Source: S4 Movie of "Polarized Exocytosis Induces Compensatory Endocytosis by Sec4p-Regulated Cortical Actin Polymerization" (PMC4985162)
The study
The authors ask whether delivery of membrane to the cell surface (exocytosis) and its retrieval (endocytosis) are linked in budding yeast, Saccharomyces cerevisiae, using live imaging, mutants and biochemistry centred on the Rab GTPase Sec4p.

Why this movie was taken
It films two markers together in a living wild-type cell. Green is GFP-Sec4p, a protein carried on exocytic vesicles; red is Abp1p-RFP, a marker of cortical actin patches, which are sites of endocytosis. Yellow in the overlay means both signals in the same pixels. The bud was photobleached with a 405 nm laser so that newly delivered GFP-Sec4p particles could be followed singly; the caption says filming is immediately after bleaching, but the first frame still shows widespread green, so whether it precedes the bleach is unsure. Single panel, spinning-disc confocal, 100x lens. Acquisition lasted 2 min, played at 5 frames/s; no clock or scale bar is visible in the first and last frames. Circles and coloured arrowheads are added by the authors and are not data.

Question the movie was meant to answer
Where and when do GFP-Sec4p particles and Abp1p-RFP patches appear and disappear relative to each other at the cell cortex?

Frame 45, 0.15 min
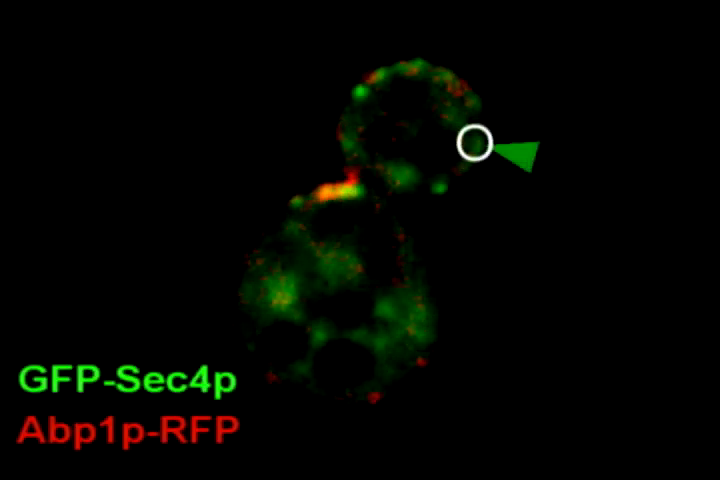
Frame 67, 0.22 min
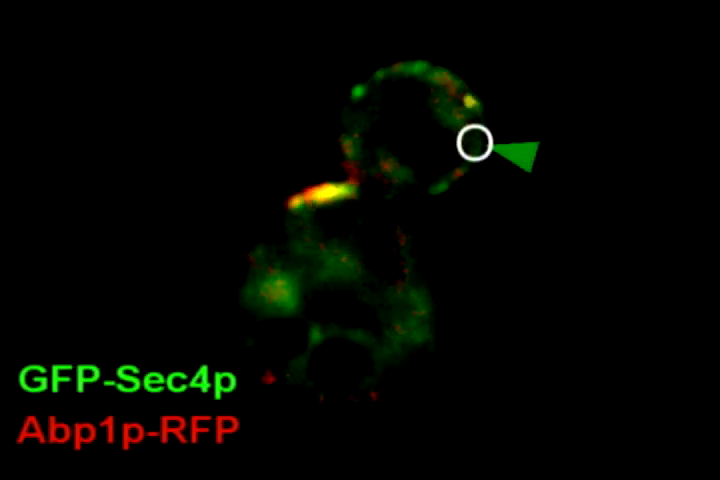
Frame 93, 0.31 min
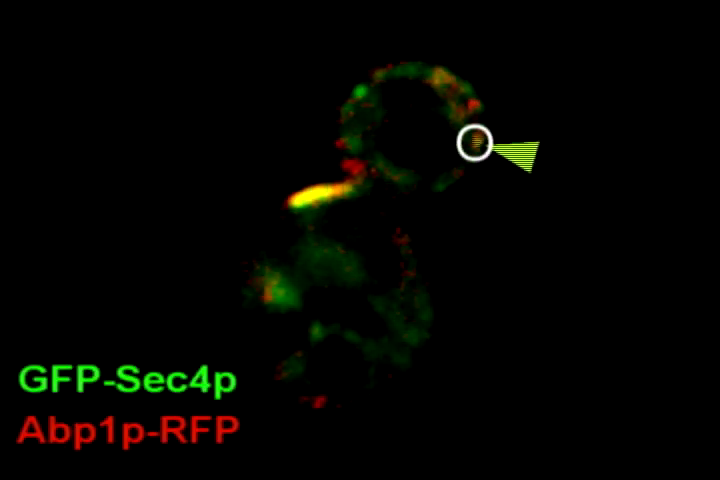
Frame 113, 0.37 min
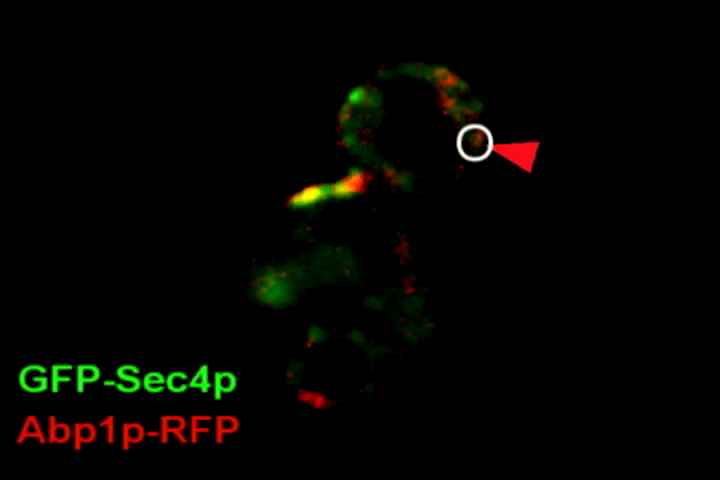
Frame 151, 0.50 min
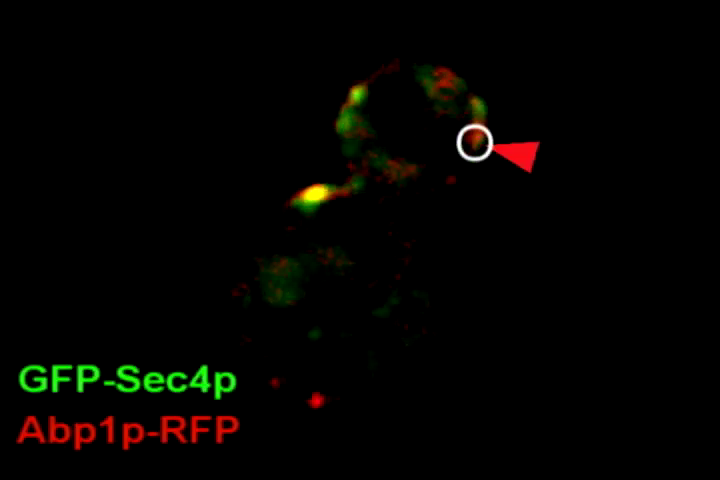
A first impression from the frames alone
An unmarked, long-lived Sec4p focus slowly converts into a large, prolonged actin patch. Seen: Sec4p is a distinct focus from about 0.12 min with little Abp1p. It overlaps Abp1p by 0.50-0.57 min, peaks near 0.62 min, and turns mostly Abp1p by 0.74-0.80 min; the patch then disperses by about 1.0 min. Known: a single vesicle tethers for only seconds and an individual Abp1p patch usually lasts well under half a minute. Inference: this is probably a cluster of deliveries that accumulates membrane before a cluster of endocytic patches is launched, suggesting a dose or delay threshold instead of one-to-one coupling. It is the clearest Sec4p-first arrival and lies outside the authors' marking.

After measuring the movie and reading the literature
One long Sec4p spot precedes an actin burst
In one yeast bud, a spot of the secretion protein Sec4p sat at the cell edge for about 20 seconds before actin (an endocytosis marker) built up on it; this was 1 of 8 long-lived Sec4p spots, and it most likely shows a known kind of delivery hot-spot beside overlapping actin patches.

What cannot be shown comes first. The first reader proposed that a cluster of deliveries piles up membrane until a threshold launches a cluster of endocytic patches. Testing that needs resolved vesicles, a fusion reporter, patch counts and a measurable dose. None exists here, and green intensity is both bleached and clipped. The claim also rests on one event.

The event itself is real. On the left flank of the bud a compact GFP-Sec4p focus stands out from 8-9 s, with almost no Abp1p under it for its first 8 s, so it is not colour bleed. Abp1p appears weakly beside and on it from 20-28 s, climbs from 30 s, saturates the display around 35-50 s, drifts clockwise and fades by about 60 s. Sec4p peaks near 38 s and is mostly gone by 52 s. The onset lead is about 20 s; by the authors' peak rule the lag is about 10 s, against their mean of about 6 s.

How typical is it? I followed every long-lived Sec4p track along the unobstructed cortex. This is 1 of 8 that starts clean and converts to a strong actin patch; most others have actin from the outset. With the focus removed, Sec4p and Abp1p correlate along the cortex, but together or with actin slightly first. The sequence is therefore not the rule in this cell. In S1 two of three marked sites show a short Sec4p lead of 7-10 s, and the third is confounded by early red. The actin patch is wide, but other red peaks are as wide about one time in ten.

The best reading, at about 65%, is a tethering hot-spot with several overlapping actin patches. A single yeast vesicle tethers for about 5 s, and hot-spots where Sec4 vesicles arrive in sequence or together have been shown to look like one long event at slow frame rates. At about 1.4 s per step that is what one would expect here. Shared location without causation is the main rival. A neighbouring actin patch also extended onto the focus at 28-33 s, just as its own arc halved; it could have supplied at most about a sixth of the final signal.

The source paper plots Sec4p-first tracks (Fig 1C) and models Sec4p as a trigger (Fig 7), but I found no account of this focus. Its exclusion of crossing or indistinct particles probably explains the missing arrowhead. What remains new is one example joining a hot-spot-like Sec4p focus to a later broad actin signal: a modest result.

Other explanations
1. Chance or shared-zone overlap: Sec4p and Abp1p both concentrate in active cortex and the order at this focus is not causal. For: with the focus removed, green-red correlation peaks at -3 s (0.33, 95% shift-null 0.19), i.e. together or red slightly first, and shows nothing at +6 to +14 s; only 1 of 8 long green tracks has this sequence; the lower marked site rises together. ~15-20%, and partly compatible with the main reading.
2. The authors' ordinary Sec4p-then-Abp1p succession, longer than usual. For: Fig 1C second kymograph, green ~12 s before clear red; S1 leads of ~7-10 s at 2 of 3 sites. Against: ~20 s lead and long red. ~10%.
3. A neighbouring Abp1p patch slides or spreads onto the focus. For: peak moves from (345,107) to (354,91) to (359,87) at 28-33 s; the lower arc lost 453 to 217 units at 25-29 s, just before. Against: that loss is at most ~16% of the final 1461. ~10% as sole source; likely contributor.
4. Sub-membrane Sec4p endosome: cortical position and cell stage argue against. <5%.
5. Bleed-through or display effect: red 0-3 under bright green argues against; bleaching and saturation exaggerate the conversion. <5% as sole cause.
The dose or delay threshold is an added claim, not a rival: ~7%.

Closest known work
PMC9671497 (opened, passages; nearest for the green event): Sec4 vesicles tether ~5 s each, and sequential or simultaneous tethering at hot-spots looks long-lived; no Abp1p there. PMC4985162 (source; opened, nearest for the order): same markers, Sec4p then overlap then Abp1p, for single particles. PMC13200705 (opened, passages): exocytic SNARE Snc2 recruits AP180; secretion seeds endocytosis, without Sec4p-Abp1p timing in passages read. PMC11451990 (abstract only): endocytic initiation in daughter versus mother cells. Left as new: one example of a hot-spot-like Sec4p focus followed ~20 s later by a broad, prolonged Abp1p signal.

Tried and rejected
Withdrawn from my first draft: (a) a clean ~24 s Sec4p lead at S1 site 3, because red was already present at green onset; (b) 'two to three times wider than ordinary', because over all red peaks it is ~1.8 times the median and at about the 90th percentile; (c) that the lower red arc did not empty: it halved at 25-29 s. Rejected: bleed-through; sliding neighbour as the whole source. Tested and negative: a general Sec4p-first rule across this cortex. With the focus included correlation peaks near +1 s (0.50); without it, near -3 s (0.33). Marked sites in this movie do not give a clean lead either: lower site rises together at 66-70 s, right site at 83 s starts with red present, left site at 96 s has red 54 and green 55 with red peaking later. S2/S3 site search was partly spoiled by overlays. Bleach-corrected dose was not attempted because of clipping.

